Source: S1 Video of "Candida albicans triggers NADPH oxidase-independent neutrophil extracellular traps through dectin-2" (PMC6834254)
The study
The authors mix mouse neutrophils with the fungus Candida albicans, either opsonized (coated with factors from fresh mouse serum) or unopsonized. They ask whether the neutrophils release their DNA as neutrophil extracellular traps (NETs), and which receptors and signals, including NADPH oxidase, are needed.

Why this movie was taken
It is the live-imaging condition with normal neutrophils (Ncf-1+/+, NADPH oxidase subunit p47phox present) and opsonized fungus; companion movies use unopsonized fungus with normal or Ncf-1-/- neutrophils. Blue is Draq5, a cell-permeable DNA dye. Red is SYTOX Orange, a cell-impermeable DNA dye that reaches DNA only if it is outside cells or the membrane is breached. Green is GFP-expressing C. albicans (strain OG1), pre-germinated before addition. The grey background appears to be transmitted light. One merged confocal panel; printed clock 0.0 to 3.1 h after fungus was added, 62 frames, about 3 min apart (calculated). Scale bar 10 µm.

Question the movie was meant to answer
What happens, if anything, to the neutrophils and their DNA during about 3 h with opsonized C. albicans, and when?

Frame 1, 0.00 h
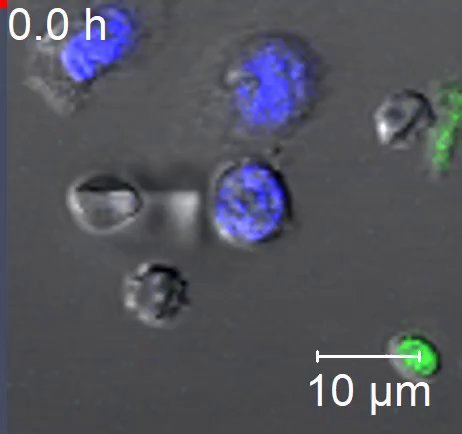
Mouse neutrophils have just met *Candida albicans* coated with serum factors, which probably include complement fragments and any antibody that binds the fungus. Neutrophils normally crawl to such targets, grip them through complement and Fc receptors, engulf them, and attack them with granule enzymes and oxidants from NADPH oxidase. Hyphae can outgrow a phagocyte. In other work, neutrophils facing large targets can decondense their chromatin and expel it as NETs, often with the oxidase's help. These cells have p47phox, so the oxidase can assemble. Draq5 shows DNA in any cell, whereas SYTOX Orange will report when DNA becomes exposed.

At the start, the three Draq5-positive cells, presumably neutrophils, have intact membranes, since none shows SYTOX signal. One is spread, with a compact, elongated nucleus and a ruffled skirt of cytoplasm, which suggests adhesion or crawling. Another is flattened, with more diffuse DNA stain, and the third is round, with mottled stain filling most of its outline. Their nuclei therefore already differ, but one frame cannot separate early decondensation from focus or orientation. The GFP-positive fungi, one elongated and one oval, touch none of these cells. The small bodies without DNA are probably red blood cells or debris; one has a crenated edge.

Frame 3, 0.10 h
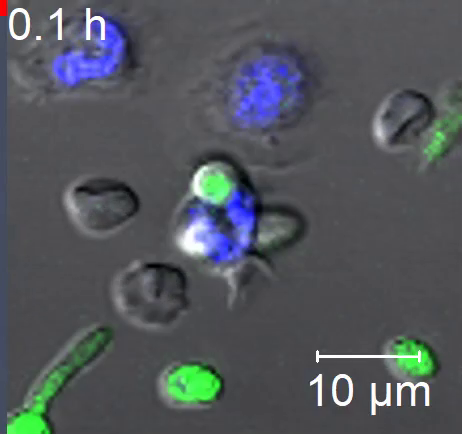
The round neutrophil has caught fungi within minutes, as expected when complement and Fc receptors recognise a serum-coated surface. At about 3 min, one GFP-positive *Candida* lay over or inside its outline and another touched its edge. Now one sits at the cell's upper end with the Draq5-stained nucleus curving away below it, and a dimmer one adjoins its side. Actin assembly probably drives the pointed membrane folds at its lower edge and the wrapping of its targets, but a single plane cannot prove that either fungus is fully enclosed. The dim one may be out of focus rather than losing GFP.

Its DNA has gone from a mottled disc to a curved band, so the first appearance was probably orientation, not decondensation. The spread neutrophil's nucleus now curves like a horseshoe, consistent with the ring-shaped nuclei of mouse neutrophils. The flattened cell keeps its diffuse stain. More fungi have settled nearby, one with a germ tube. No cell admits SYTOX, so capture precedes any DNA exposure.

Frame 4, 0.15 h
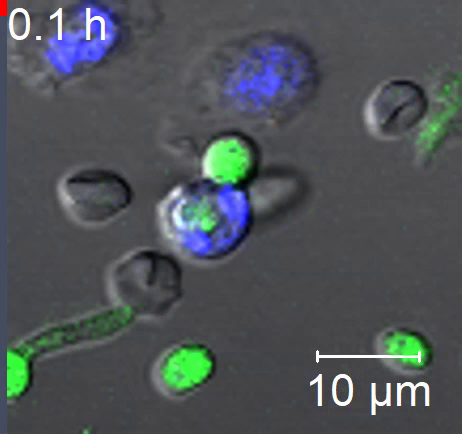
The round neutrophil now seems to be drawing fungal material inside. Patchy GFP signal lies in the middle of its outline, while the Draq5-stained nucleus is pressed into a crescent along the opposite margin, as expected if a phagosome takes up the cell's centre. The pointed folds have gone and the cell is rounder, so its cortex has probably been pulled in around the cargo. A bright yeast body still protrudes from its upper edge. This could be the cell caught earlier, with its germ tube now inside, or a second fungus. The weak, patchy internal signal could come from a germ tube crossing the focal plane, and is not yet evidence of killing. The fungus at its side shows almost no GFP, probably because of focus.

The flattened neutrophil has stretched, with a thin veil extending toward the captured yeast, but its DNA remains diffuse. No nucleus takes up SYTOX, so engulfment is proceeding with membranes intact.

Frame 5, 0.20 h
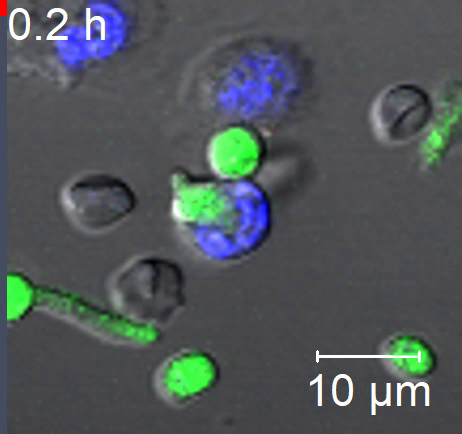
The round neutrophil holds a second fungus, separate from the yeast at its upper edge. The patchy internal GFP signal is now a bright, broad body reaching the cell's left margin, with a short projection, probably a germ tube or bud, poking out beyond it. This settles the earlier doubt: the inner fungus is not the germ tube of the yeast above, which is now a complete sphere merely touching the cell. The inner fungus still holds GFP, so its earlier dimness was probably focus or orientation rather than killing. With part at the cell edge, engulfment may be incomplete, or the cargo may have turned.

The nucleus bends around this cargo as a thick, still sharply bounded C, so its chromatin looks displaced rather than dispersed. The flattened neutrophil has become more compact and moved closer to the shared yeast, perhaps to compete for it. The free germinated fungus has swung around without clear lengthening, so it is only loosely anchored. All nuclei still exclude SYTOX.

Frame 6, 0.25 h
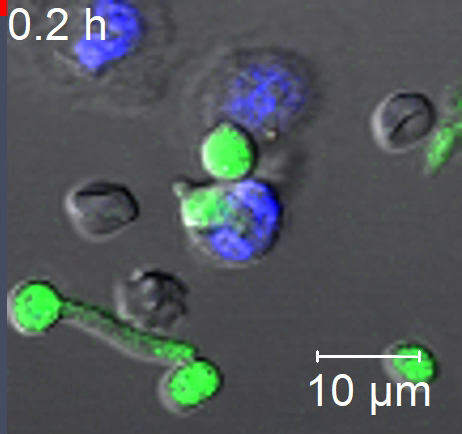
The round neutrophil still holds its inner *Candida* without completing visible uptake. The fungus remains at the cell margin, with dim GFP reaching toward the cell centre, and the Draq5-stained nucleus now appears as two thick lobes along the far side, probably the same bent nucleus tilted. The small projection, which I took for a germ tube or bud, no longer shows GFP, so it could be a neutrophil membrane fold instead. The shared yeast now touches the flattened neutrophil too, while the spread neutrophil has shifted inward, extending a broad, thin veil.

The free germinated fungus has moved until its tip meets a neighbouring yeast. Its germ tube looks about 1 µm longer, a plausible gain from tip growth in 3 min, although tilt could contribute. GFP concentrates near the tip; in other *Candida* work, cytoplasm advances with the tip and leaves vacuoles behind. No nucleus admits SYTOX, so there is still no sign of NET release.

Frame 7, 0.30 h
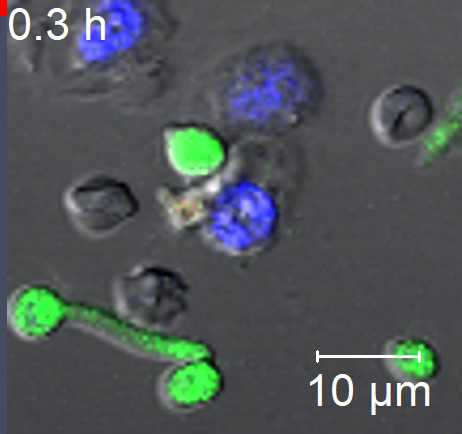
The round neutrophil has abruptly collapsed, and its inner *Candida* has lost its GFP at the same step. Within about 3 min the smooth, rounded cell body shrinks to a rim fitting closely round the nucleus, now about 7 µm across, while a thin, rounded membrane appears beside it, perhaps a bleb or veil. Such a loss of cytoplasmic volume could be the start of lysis, although cell spreading or turning could contribute. The fungus leaves a ragged, shrunken body with faint flecks of mixed GFP and SYTOX signal. Oxidants and granule enzymes could breach it, letting GFP leak out and SYTOX in, but the flecks are too weak to prove killing.

The nucleus has relaxed from a bent band into a compact ring, the usual mouse form, as expected once cargo no longer pushes on it. It still excludes SYTOX, as do the other nuclei.

The shared yeast has swung away from the flattened neutrophil and now looks pointed, from turning or early germination. The free germ tube has gained roughly another 1 µm, supporting true tip growth.

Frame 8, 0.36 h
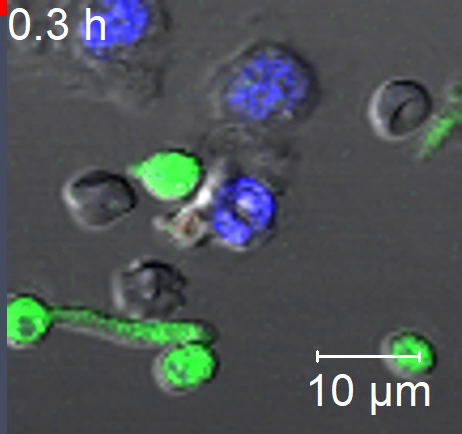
The round neutrophil has probably begun to lose its membrane barrier, minutes after its body collapsed. A faint SYTOX signal lies over its Draq5-stained ring for the first time, while the other two nuclei show none. The signal is weak enough to need confirmation, but it sits on the nucleus and not just on the ragged body beside it. The DNA itself remains a sharp, compact ring, so no NET is visible.

The yeast at this cell's edge has probably begun to germinate despite its serum coat. Its point is now a distinct GFP-filled nub facing away from the neutrophil, so early germination fits better than turning alone. The yeast has also swung about 3–4 µm toward the ragged body. It stays beside a bright ridge of neutrophil surface, probably a membrane fold gripping it through complement or Fc receptors, but it is not enclosed. The ragged body's broad GFP signal has not returned, which weakens a brief focus loss.

The free germ tube has straightened and gained perhaps another 1 µm, while a GFP-free patch in its mother yeast fits an enlarging vacuole.

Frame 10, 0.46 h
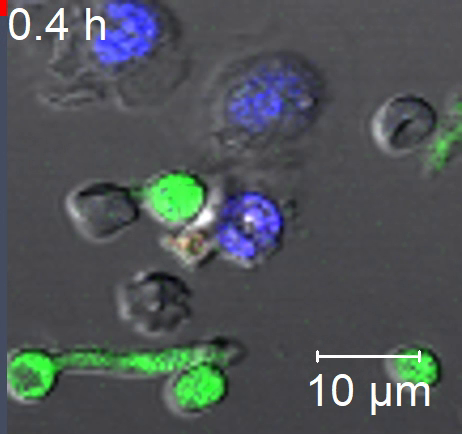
The round neutrophil is leaking: its faint nuclear SYTOX signal of 0.36 h has risen with each frame, while Draq5 over the same ring slowly falls and both other nuclei stay SYTOX-negative. The nucleus keeps its compact ring form, so the membrane has become permeable without any visible chromatin spreading. Oxidants, lytic enzymes or damage from the captured fungi could each have breached it.

The flattened neutrophil's Draq5 signal has grown dimmer and more speckled, but its nuclear area has not enlarged. A thin nucleus or one partly outside the confocal plane explains this better than decondensation. The spread neutrophil throws out a rounded bulge, then a thin, smooth sheet beside ruffles, consistent with actin-driven protrusion.

The free *Candida* germ tube has gained about 2 µm in 6 min; its GFP-poor tip probably tilts out of focus. Its mother yeast's GFP-free patch has enlarged, as a growing vacuole would. The nub of the yeast at the round neutrophil has become a short, thin tube reaching the neighbouring DNA-free body. The ragged body's mixed GFP and SYTOX flecks persist, which favours a damaged fungus over brief focus loss.

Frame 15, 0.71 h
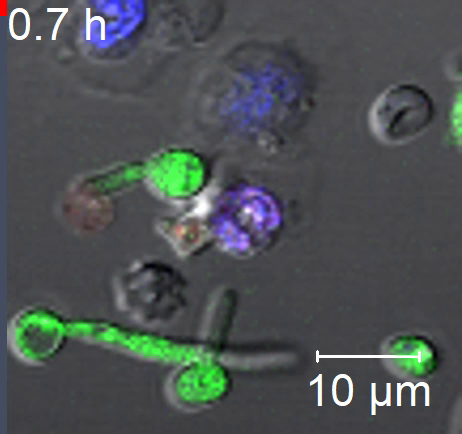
The round neutrophil's membrane leak is deepening: the SYTOX signal that began at about 0.36 h has more than tripled since 0.46 h and now tints the whole nucleus. The DNA stays a sharp ring of unchanged size, so permeability has come before any visible chromatin spreading. This looks like early lytic death, perhaps from oxidants or damage by the fungus, and not yet a NET. The flattened neutrophil's Draq5 signal continues to fade, yet its nuclear area does not grow and SYTOX stays out, so a thin or out-of-focus nucleus remains likelier than decondensation.

*Candida* keeps growing despite the serum coat. The yeast held at the dying neutrophil now has a germ tube about 6 µm long against the neighbouring DNA-free body, which within 3 min collapses to a faint, SYTOX-tinged disc. It was probably a red blood cell that lysed, leaving a ghost; contact alone does not prove the fungus caused it. With no nucleus to stain, its tint shows that weak SYTOX signal need not mean DNA. The free germ tube gains about 5 µm, and a second outgrowth emerges beside it, probably from the adjoining yeast. Their GFP-poor ends likely lie outside the confocal plane.

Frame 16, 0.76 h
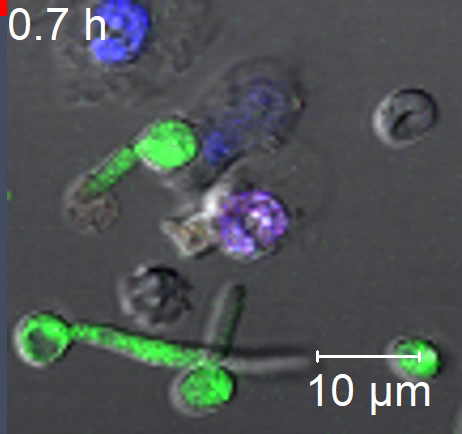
The flattened neutrophil is crawling onto the germinated *Candida*, probably gripping it through complement or Fc receptors. Within one frame the cell has gone from a rounded outline to an elongated one reaching the yeast. It carries a compact Draq5-positive lobe to the contact, while the rest of its DNA signal stays faint. The yeast has swung roughly 3 µm away from the dying neutrophil's bright ridge, its germ tube still resting on the ghost, so this neutrophil may be tugging it. Such rapid shape change and a dense nuclear lobe are further evidence against decondensation: the scattered stain was probably largely a thin or out-of-focus nucleus. It still excludes SYTOX.

The round neutrophil takes up still more SYTOX, together with Draq5 in a ring that has not spread, so lysis still fits better than a NET. The spread neutrophil's nucleus is a compact, SYTOX-negative ring. Near the free fungi, one outgrowth lengthens by about 1 µm, so *Candida* growth continues.

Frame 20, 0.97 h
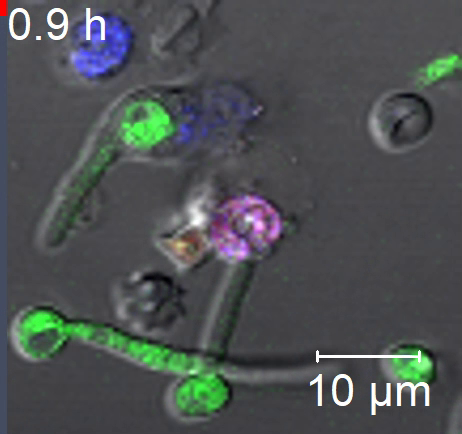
The flattened neutrophil is now wrapping the germinated *Candida*. A small membrane cup formed where they touch, then between about 0.9 and 0.97 h a smooth sheath swept round the yeast and started down its germ tube. Complement and Fc receptors probably drive this zipper-like spread by triggering actin assembly. The germ tube, lengthening by about 3 µm in 9 min, still sticks out, so engulfment looks incomplete. GFP persists beside a new vacuole-like gap, with no sign of killing. The neutrophil's nucleus lost its dense lobe and regained it at the yeast while still excluding SYTOX, which favours reversible squeezing over decondensation.

The dying neutrophil's SYTOX signal keeps rising, yet its ring stays compact: more leak, no NET. A free outgrowth has grown about 2.5 µm to touch it, too late to have caused the breach. The ragged body's GFP and SYTOX signals have strengthened, supporting a damaged fungus. The spread neutrophil has pulled in its skirt, and its nucleus remains SYTOX-negative.

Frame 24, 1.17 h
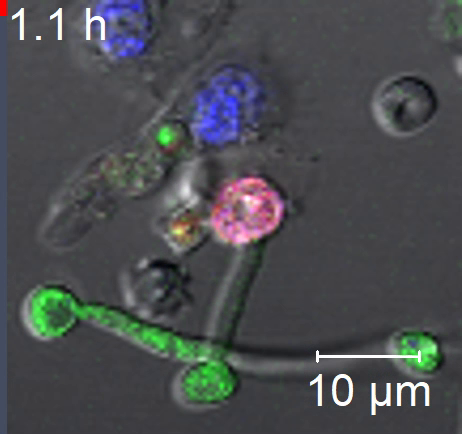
The neutrophil wrapping the germinated *Candida* has probably just killed it. Over about 9 min the GFP-free gap in the yeast swells until the cytoplasm is only a thin rim, as a dilating vacuole would leave it, while its germ tube still holds GFP. Within the next 3 min the yeast collapses, leaving one compact GFP bead beside a SYTOX spot, with mixed flecks along a nearly GFP-free, ghostlike tube. Oxidants and granule enzymes could rupture the fungus this way, though the movie does not show which acts. The earlier ragged body lost GFP just as abruptly, so killing now fits it better too.

The attacking neutrophil survives the event: its Draq5-stained nucleus becomes denser and still excludes SYTOX, further evidence against decondensation. The round neutrophil takes up more SYTOX, but its DNA stays compact, so no NET is visible. Beyond the neutrophils' grip, free *Candida* keep GFP and one hypha grows several micrometres.

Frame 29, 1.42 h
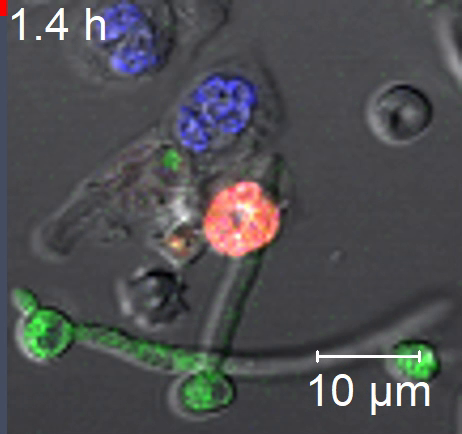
The attacking neutrophil stays active over the *Candida* it ruptured, spreading a broad veil across the remains. The mixed flecks along the dead germ tube fade within minutes and the GFP bead dims more slowly. Digestion or leakage could cause this, but so could the corpse moving out of the confocal plane, so the fading alone does not show breakdown. The cell's nucleus resolves into a lobed ring with sharp clumps that still excludes SYTOX. Killing has therefore not committed this cell to NET release.

The dying neutrophil's DNA shifts steadily toward SYTOX, which probably displaces or outshines Draq5 as more leaks in. Its ring widens by just under 10% and the hole narrows, continuing a slow rise that began around 1.1 h after most of an hour at constant size. The chromatin may therefore be loosening, but its edge stays sharp and no DNA spills out.

Fungi that were not wrapped keep growing. The hypha touching the dying neutrophil now seems to emerge on its far side, as if it grew beneath or through the corpse, and a free yeast starts a second GFP-filled outgrowth, reaching about 3 µm.

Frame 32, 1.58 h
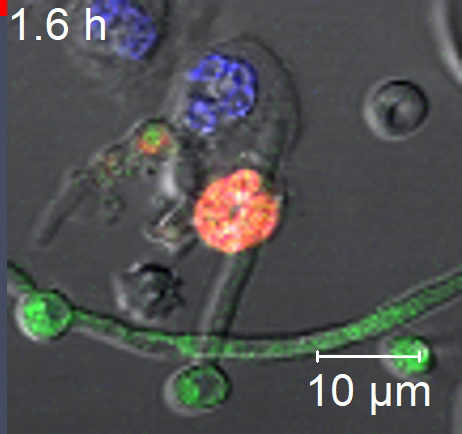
The attacking neutrophil is pushing a broad, smooth front outward on the side away from the *Candida* it killed, along the hypha that emerged beyond the dying cell. This looks like spreading on a new target, though overlap in one plane cannot show wrapping. Between 1.47 and 1.52 h the veil over the remains disappears from view. At that same step SYTOX signal reappears around the GFP bead and along the tube, and the neighbouring hypha fills with GFP along a length that had looked empty, so a focus change must explain part of this. DNA and some GFP evidently persist in the corpse. The neutrophil's nucleus opens into a clumped, lobed C and still excludes SYTOX.

The dying neutrophil's DNA swells further, from about 7.4 to 8 µm across, while its central hole narrows. This supports slow chromatin loosening after lysis, though focus may add to it. Its edge stays sharp, so no NET is visible. The free yeast's second outgrowth now leaves the field, so unwrapped fungus continues to grow.

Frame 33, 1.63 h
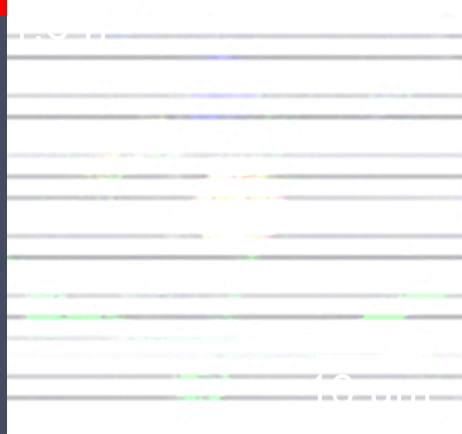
Neither the neutrophils nor the *Candida* show any clear change over these 3 min, and the whitened field is an exposure fault, not a burst of released DNA. In the few readable strips, the attacking neutrophil's Draq5-stained nucleus lies where it was, with no SYTOX detectable over it, so its membrane is probably still intact. The dying neutrophil's SYTOX-positive DNA also remains in place as one compact mass. It looks slightly wider, but glare could broaden its edges, so this adds nothing firm to the case for slow chromatin loosening.

GFP persists in the free yeast and along the hypha, as expected of living fungus that no neutrophil has wrapped. The strips show no DNA strands, but they miss most of the field, so they cannot rule out NET release or local changes in membrane and veil.

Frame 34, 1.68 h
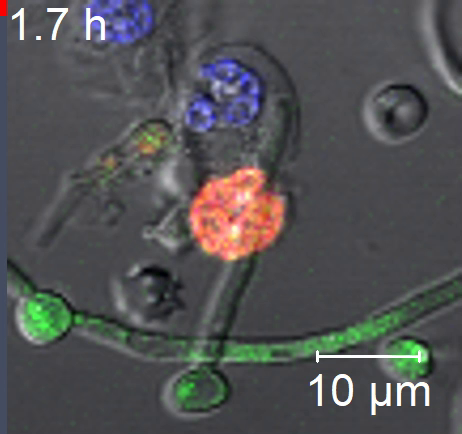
The dying neutrophil's chromatin is still loosening. Its SYTOX-filled DNA now spans about 9 µm, against 8 µm at 1.58 h, and has largely filled the central hole, while a blunt lobe pushes toward the attacking neutrophil. With the ring form nearly lost, decondensation fits better than focus alone. Histone-cutting granule proteases could drive this, as in other NET studies, but passive swelling after lysis could too. The mass is still bounded, with no strands, so it is not yet a clear NET.

The attacking neutrophil excludes SYTOX, and its nucleus forms rounded lobes with dense rims, as expected of peripheral heterochromatin. A GFP-poor tube now runs clearly on from the corpse along the inside of this cell's curved edge, which supports the idea that the cell is wrapping the hypha that passed the corpse, though overlap remains possible. The killed *Candida* keeps mixed GFP and SYTOX signal, while unwrapped fungi retain GFP.

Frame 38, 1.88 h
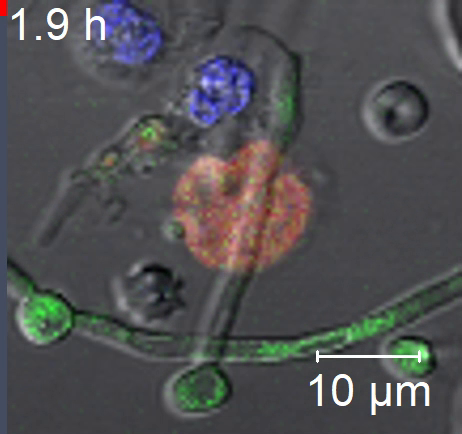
The dying neutrophil's loosened chromatin is now spreading out as what is probably a NET. Over 12 min its SYTOX-stained DNA expands from about 9 to 13 µm, beyond the original cell's outline, in steady steps much faster than the earlier swelling. It dims as it widens, as expected if the same DNA is diluted over more space. The bright surface ridge beside it disappears and the ragged body shrinks to a small remnant, so the cell's remaining structure is probably giving way. The cloud is smooth-edged, without strands. It came more than an hour after SYTOX entry, so lysis preceded expansion here; oxidant-dependent signalling, proteases or passive unfolding could each contribute.

The hypha runs through or beneath the DNA and looks intact. GFP strengthens in its far segment along the attacking neutrophil's edge, supporting a living hypha wrapped by that cell, although focus may help. Both other neutrophils still exclude SYTOX, so DNA release remains confined to one cell.

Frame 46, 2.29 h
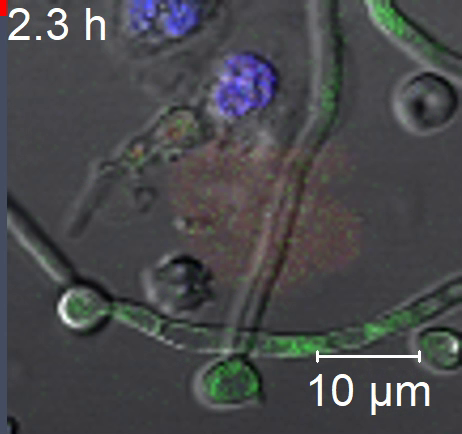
The lysed neutrophil's DNA has become a diffuse extracellular cloud, now about 18–19 µm across against 13 µm, which makes NET release much more secure. It spread throughout this interval, slowing somewhat after about 2.2 h, and its lobed, sharp edge dissolved between about 1.93 and 2.08 h, so whatever still confined the chromatin probably gave way. Its SYTOX signal fell steeply during this spread and only slowly afterwards, as dilution would predict. The fall exceeds what the wider area explains, so DNA also left the imaged plane or was lost, for example to nuclease. Bleaching is less likely, since the signal held steady before the spread.

The trap does not visibly harm the hypha running through or under it. In about 3 min this hypha swings from a bend along the attacking neutrophil's edge to nearly straight, then grows out of view with GFP intact. Stiff wall and tip growth probably defeated the wrapping. A free yeast and its leftward tube lose most of their GFP by about 2.24 h, perhaps through focus or vacuolation.

The attacking neutrophil's nucleus has rounded up, and from about 2.1 h SYTOX joins Draq5 over it, rising frame by frame while its neighbour shows none. Its membrane has therefore begun to leak.

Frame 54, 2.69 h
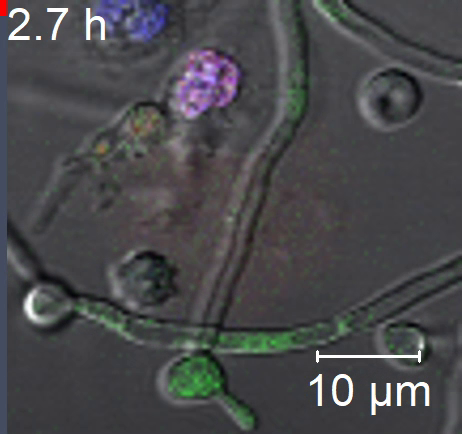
The attacking neutrophil's membrane leak is deepening, having begun about an hour after it ruptured its *Candida*. SYTOX has built up more than threefold over its DNA since 2.29 h, while its neighbour stays SYTOX-negative. The nucleus remains compact, about 6 µm across with clumps and gaps, so permeability again precedes any chromatin spreading, as in the first cell. Oxidants, lytic enzymes or damage from the hypha could each have breached it. Its survival after the kill was therefore temporary, though this is not yet a NET.

The first cell's DNA cloud loses roughly half its remaining SYTOX signal while widening by only about 2 µm; nuclease cutting, dispersal or bleaching could explain that. Its edge still stops at the leaking neutrophil, whose body probably excludes it.

The yeast at the base of the hypha crossing the NET extends another germ tube about 4–5 µm, filling it with GFP, so this fungus remains alive and growing beside the released DNA.

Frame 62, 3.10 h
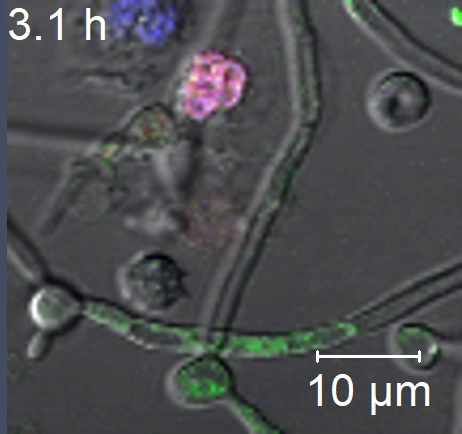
The first neutrophil's NET has nearly vanished from view. The spread cloud lost about 70% of its remaining SYTOX signal between 2.74 and 2.95 h, leaving a patch about 5–6 µm wide beside the hypha. That patch strengthens from 2.80 h as the outer material fades, and a last wisp across the hypha seems to draw inward, so recoil of detached DNA may contribute. However, the patch gains only a small part of the signal lost around it, so most of the DNA must have been cut up, washed away or left the plane. The hypha stays equally sharp, which argues against a large focus shift, though nearby surface folds do become more distinct.

The attacking neutrophil keeps admitting SYTOX, which now dominates over Draq5. Yet its nucleus stays clumped and about 6 µm across, so by 3.1 h it has lysed without visible NET release. The spread neutrophil still excludes SYTOX, so the fates differ among three cells in one field.

*Candida* outlasts the trap: a free yeast sprouts a new outgrowth from about 2.9 h, reaching roughly 2.5 µm, and the neighbouring germ tube grows out of view.

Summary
Neutrophils capture serum-coated *Candida*, probably through complement and Fc receptors, then try to engulf and kill it. Here a round neutrophil seized fungi within 0.1 h. At 0.30 h its body abruptly collapsed, and its inner fungus became a ragged, GFP- and SYTOX-flecked remnant, probably killed. SYTOX entered this neutrophil from about 0.36 h, yet its nucleus stayed a compact ring of constant size until about 1.1 h. Its chromatin then swelled slowly (about 1.1–1.7 h), spread past the cell outline by 1.88 h, and formed a diffuse cloud about 18–19 µm wide by 2.29 h. Most of this cloud was gone by 2.95 h.

A second neutrophil wrapped a germinated yeast at 0.9–0.97 h. The yeast collapsed by 1.17 h while the neutrophil still excluded SYTOX. This cell leaked from about 2.1 h, but its nucleus remained clumped and compact. The third neutrophil kept its membrane intact. Unwrapped *Candida* kept making hyphae throughout, including one crossing the released DNA.

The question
The movie answers partly. One of three normal neutrophils released its DNA, in the order fungal capture (0.1 h), cell collapse and membrane permeability (0.30–0.36 h), chromatin loosening (1.1–1.7 h), and extracellular spread (1.7–2.3 h). The frames at 0.30, 0.36, 0.71, 1.68, 1.88 and 2.29 h show this best. A second cell lysed without visible release by 3.1 h, and the third stayed intact, so SYTOX entry alone does not mean a NET. The cloud is probably a NET, but no marker such as citrullinated histone or elastase separates it from passive unfolding after lysis. Three cells cannot give a frequency, and this movie alone cannot show that opsonization, any receptor or NADPH oxidase is required. In the companion movies, with unopsonized fungus, neutrophil DNA also becomes SYTOX-positive and swells, with or without p47phox, but the main mass stays bounded to 3.1 h; with so few cells this is no basis for a comparison.

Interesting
1. The first neutrophil became permeable about 45 min before its chromatin began to swell and about 1.4 h before it spread past the cell outline. In NETosis induced by a chemical activator in human neutrophils, chromatin expands inside the cell from about 1 h and the membrane ruptures only near 2 h (PMC6138659). Lysis followed by slow proteolysis could explain the reversal, as could toxin damage: the hyphal toxin candidalysin can trigger compact NET-like structures by another route (PMC10626426). I am confident of the order in this one cell, not of the cause. Elastase or PAD4 inhibitors, candidalysin-deficient fungus and histone staining would test it.

2. The wrapped yeast seemed to swell its vacuole before collapsing, about an hour before its captor leaked. Vacuole failure may be part of killing. Confidence is moderate, because the free yeast that lost most of its GFP by about 2.24 h later sprouted, so GFP loss alone is not death. Vacuole and viability dyes, with oxidase-deficient neutrophils, would test it.

3. The DNA cloud disappeared within an hour while a hypha grew through or beneath it. *C. albicans* is reported to secrete nucleases that dismantle NETs (reviewed in PMC9245010); serum nucleases, dispersal out of the plane or recoil could also remove it. Recoil alone cannot, because the remaining patch gained little of the signal lost. Confidence in the cause is low. Z-stacks, nuclease inhibitors and hyphal growth rates inside and outside clouds would help.

